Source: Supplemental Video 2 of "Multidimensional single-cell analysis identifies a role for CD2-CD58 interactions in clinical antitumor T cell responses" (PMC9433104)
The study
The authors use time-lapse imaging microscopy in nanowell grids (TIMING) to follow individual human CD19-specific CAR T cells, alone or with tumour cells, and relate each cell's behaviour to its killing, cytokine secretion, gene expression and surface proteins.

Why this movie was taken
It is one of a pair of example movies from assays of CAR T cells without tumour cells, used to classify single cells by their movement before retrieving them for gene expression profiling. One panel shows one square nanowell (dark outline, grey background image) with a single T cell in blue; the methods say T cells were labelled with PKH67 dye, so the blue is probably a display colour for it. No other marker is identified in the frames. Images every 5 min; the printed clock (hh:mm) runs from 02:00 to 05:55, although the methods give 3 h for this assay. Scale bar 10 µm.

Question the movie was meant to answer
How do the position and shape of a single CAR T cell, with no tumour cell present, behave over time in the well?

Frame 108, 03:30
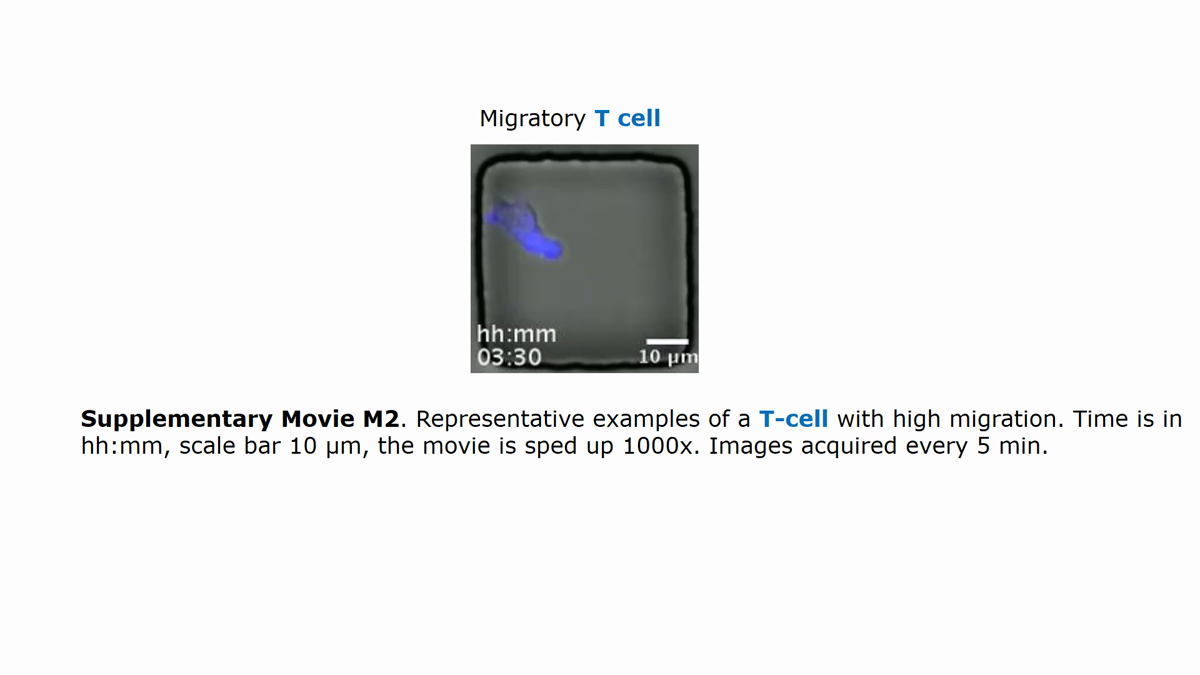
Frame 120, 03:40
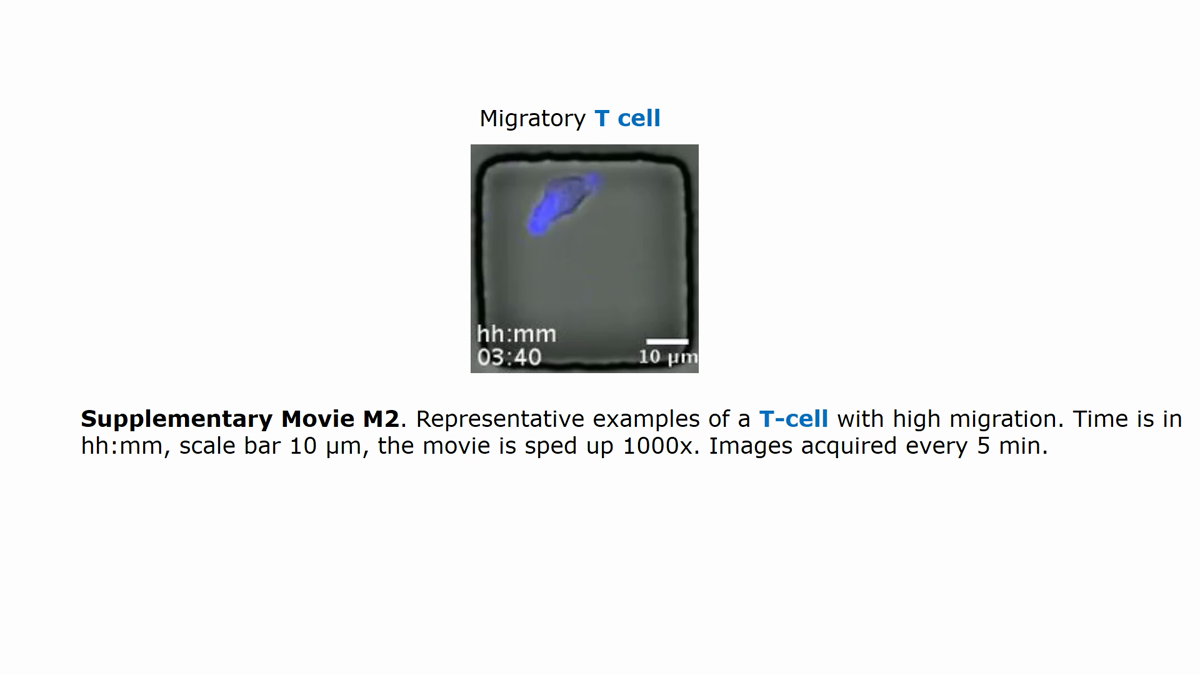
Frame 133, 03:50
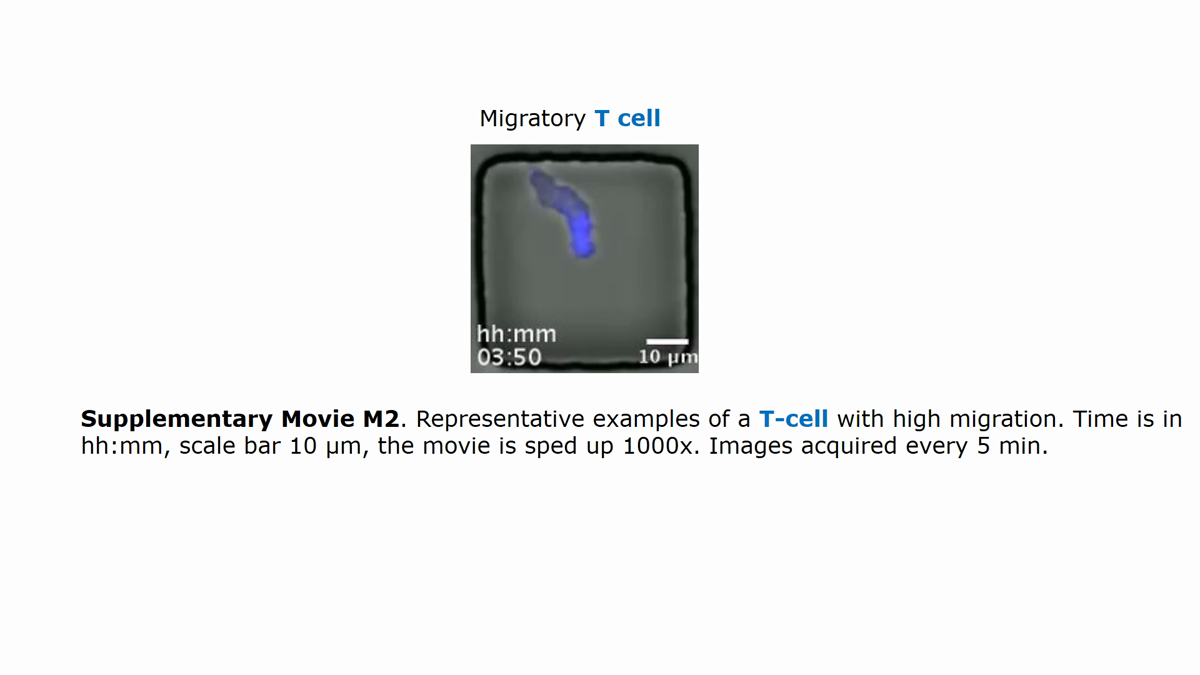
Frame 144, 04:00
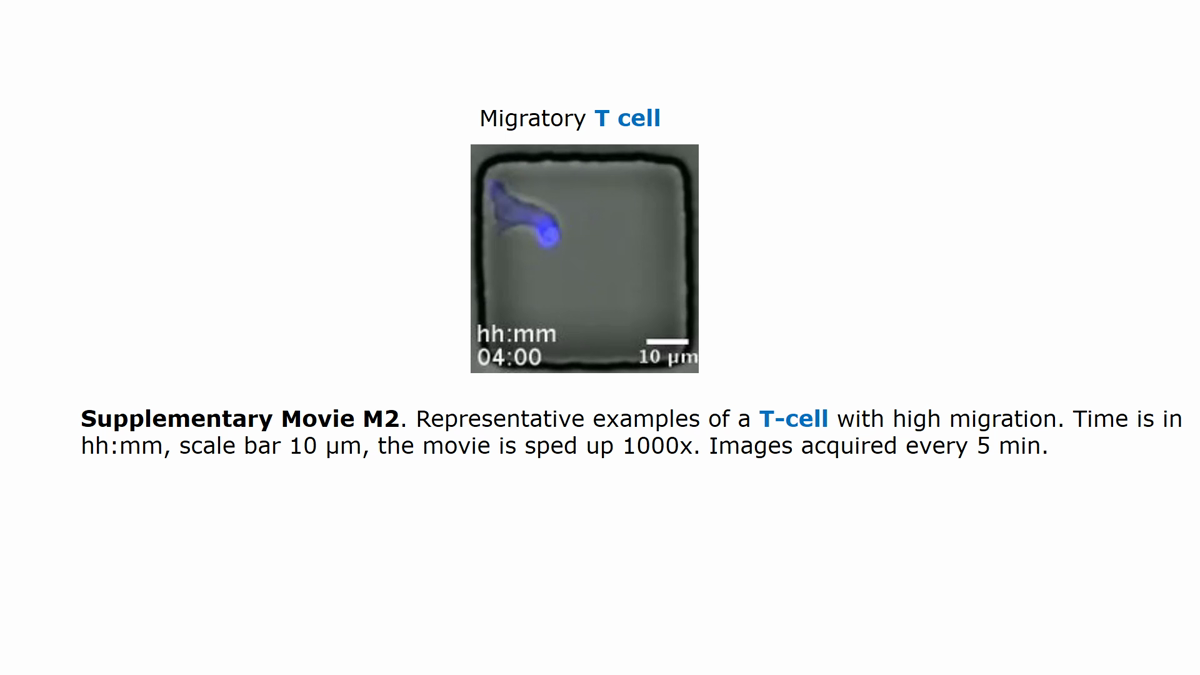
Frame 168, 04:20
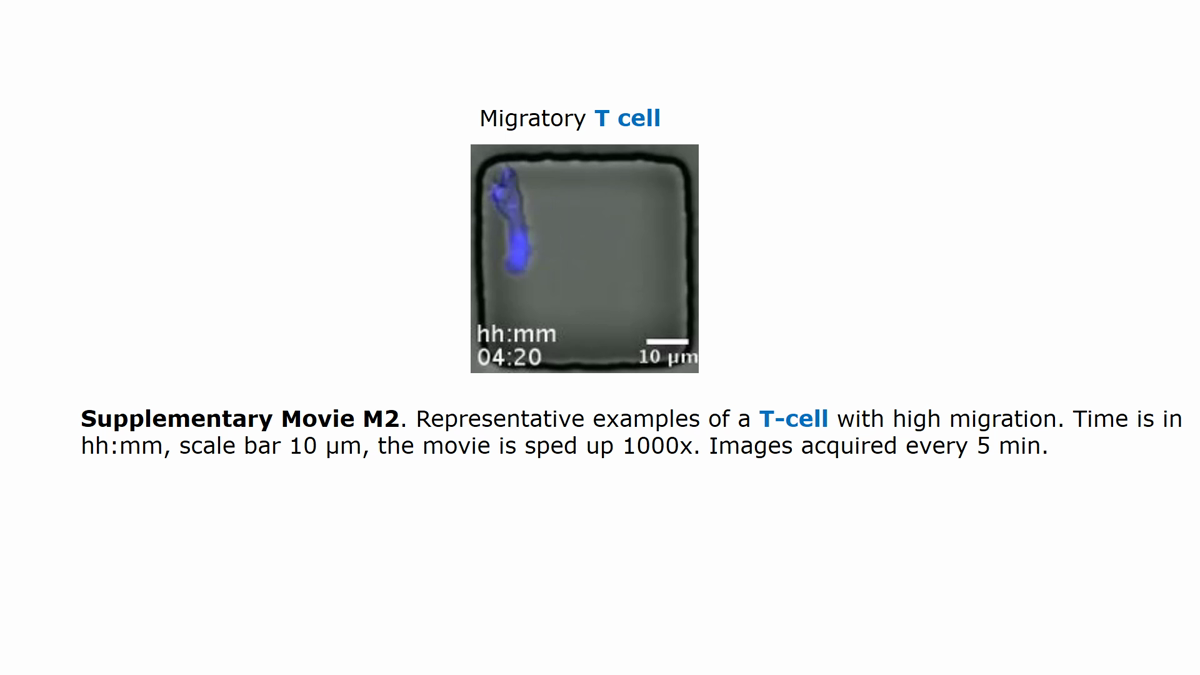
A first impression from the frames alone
The front swings back and forth about the corner like a pendulum, while the tail counter-swings. Frames show: read in order, the headings do not look like independent random turns. From 03:40 to about 04:05 the front rotates one way, from along one wall to facing the adjoining side wall. By 04:25 it has rotated back through the corner, by 04:35 it faces the side wall again, and by 04:45–04:50 it has rotated back and the cell leaves. Each swing is roughly 90–130° and passes through the corner direction, and the later half-swings (about 10 min) are shorter than the earlier ones (about 20–25 min). The tail often shifts to the opposite side. Inference: blocked protrusion could alternate between two free flanks with delayed local inhibition, or the elastic body and loose uropod could steer the front. Only about two cycles are seen, so chance is a real alternative. The notes treat each turn separately.

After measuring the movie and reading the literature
T cell swings its front in a corner
One lone CAR T cell stayed in one corner region of its tiny well for 75 minutes and turned its front back and forth four times, but the turns show no detectable rhythm, and a cell imaged every 5 minutes cannot reveal what makes it turn.

The decisive tests cannot be run here: many lone cells at corners, a wall-free control, and imaging fast enough to see whether one front swings or new fronts replace it. What follows concerns one cell and one corner visit.

A lone CAR T cell crawled into the upper-left quarter of its well and stayed for 16 successive images, 03:30–04:45. I measured front, tail and body axis in each real image. The back-and-forth is seen: the heading went to 32° (up-right) at 03:40, 174° (left) at 04:05, 65° at 04:25 and 130° at 04:35, before turning away. A separate axis fit agrees. That is four reversals and three complete half-swings; the swings at either end belong to longer clockwise sweeps of nearly 300°. The claimed shortening rests on one swing.

No rhythm was detected. Turn signs alternate at chance (0.47 against 0.50 shuffled; 0.59 against 0.53 by the other axis), and the number of swings fits shuffled turns, correlated noise and a bounded walk. The spectral test would find a clean 40-minute swing but miss a noisy or slower one.

The tail does move opposite to the front, in 14 of 18 steps, but in 14 of 18 outside this interval too, as a long body turning about its middle would. In the corner the tail later takes up the front's direction more than the converse (28° against 46°, P=0.019, uncorrected), which argues weakly against tail steering; this lead is not seen outside.

Ordinary crawling within walls is my best explanation, but a simulation made me less sure. A random crawler that keeps pushing at the wall stays this long in 24–34% of runs, and about a quarter of those stays have four reversals, provided it turns as much as this cell. With less turning noise this falls to 1–2%. Crawlers that slide along walls or reflect from them almost never stay so long. The cause of the stay and of the reversals is therefore untested.

The other four movies cannot decide: one holds an immobile corner cell, three have tumour cells and short free phases. The paper's Figures 1 and 2 plot speed and centroid tracks, not turning at walls. Zigzag turning is known in Dictyostelium and microglia on open surfaces, with timing of about half a minute to two minutes. I found no T-cell corner pendulum in print, and this movie does not establish one.

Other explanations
1. Delayed inhibition or another oscillator of the front at the corner (about 15%). For: four reversals during one long dwell that simple sliding and reflecting walkers do not reproduce. Against: alternation at chance, intervals 25, 20, 10, 35 min; published zigzag timing about 0.5–2 min. The rhythm test is weak for slow or noisy swings.
2. Elastic body or loose tail steering the front (about 5%). For: front–tail anticorrelation, r=-0.56 in the core. Against: same 14/18 opposition outside; in the corner the tail arm later resembles the earlier front arm (28°) more than the converse (46°; P=0.019, uncorrected), bend goes with the next tail turn (r=0.61) not the next front turn (r=0.11). Limits: the first r shares a noise term; the lead is absent outside (37° vs 40°, P=0.31); the two arms mostly turn together (r=0.87 at zero lag).
3. Unrelated new fronts or loops missed between images (about 15%, can overlap with the best explanation). Front tip moves up to 101 px (26 µm), tail up to 73 px (19 µm) per 5 min; rotation sense is assumed.
4. Display or segmentation artefact: rejected for headings.

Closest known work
Nearest: PMC3110194 (opened at keyword passages): freely crawling microglia and a model cell turn in zigzags; discusses oscillating Dictyostelium and front–tail elastic coupling giving lateral oscillation in keratocytes. Same: alternating turns and the elastic idea. Differs: open floor, 15-s imaging, many turns. Left as new: only that a T cell reversed four times during one corner stay, with no rhythm shown.
PMC3310873 (opened): cortical memory explains zigzag pseudopods; bias lost in 30–40 s; no corner.
PMC6705860 (opened): ruffles bias the next turn in microglia; inter-turn about 2 min.
PMC10553818 (opened): local negative feedback at the front of neutrophil-like cells; no corner swings in the passages read.
Not opened: PMC4262208 (channel-wall polarity), PMC2668753 and PMC2920832 (ordered pseudopods).
No T-cell corner pendulum found in 10 searches.

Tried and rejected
Rhythm against shuffled turns, AR(1) and bounded walk: not detected, with limited power. Damping: not supported. Corner-specific counter-swing: not supported, same outside. Tail steering: disfavoured, not excluded. Slide and reflect walkers as explanations of the dwell: fail. Not possible here: shuffled turns across many cells, round wells, wall-free control, 10–20 s imaging, actin/Rac reporter. Failed calls: first view cropped too low; a check crashed partway, repeated as 36; a check gave no output, rerun lighter as 39.

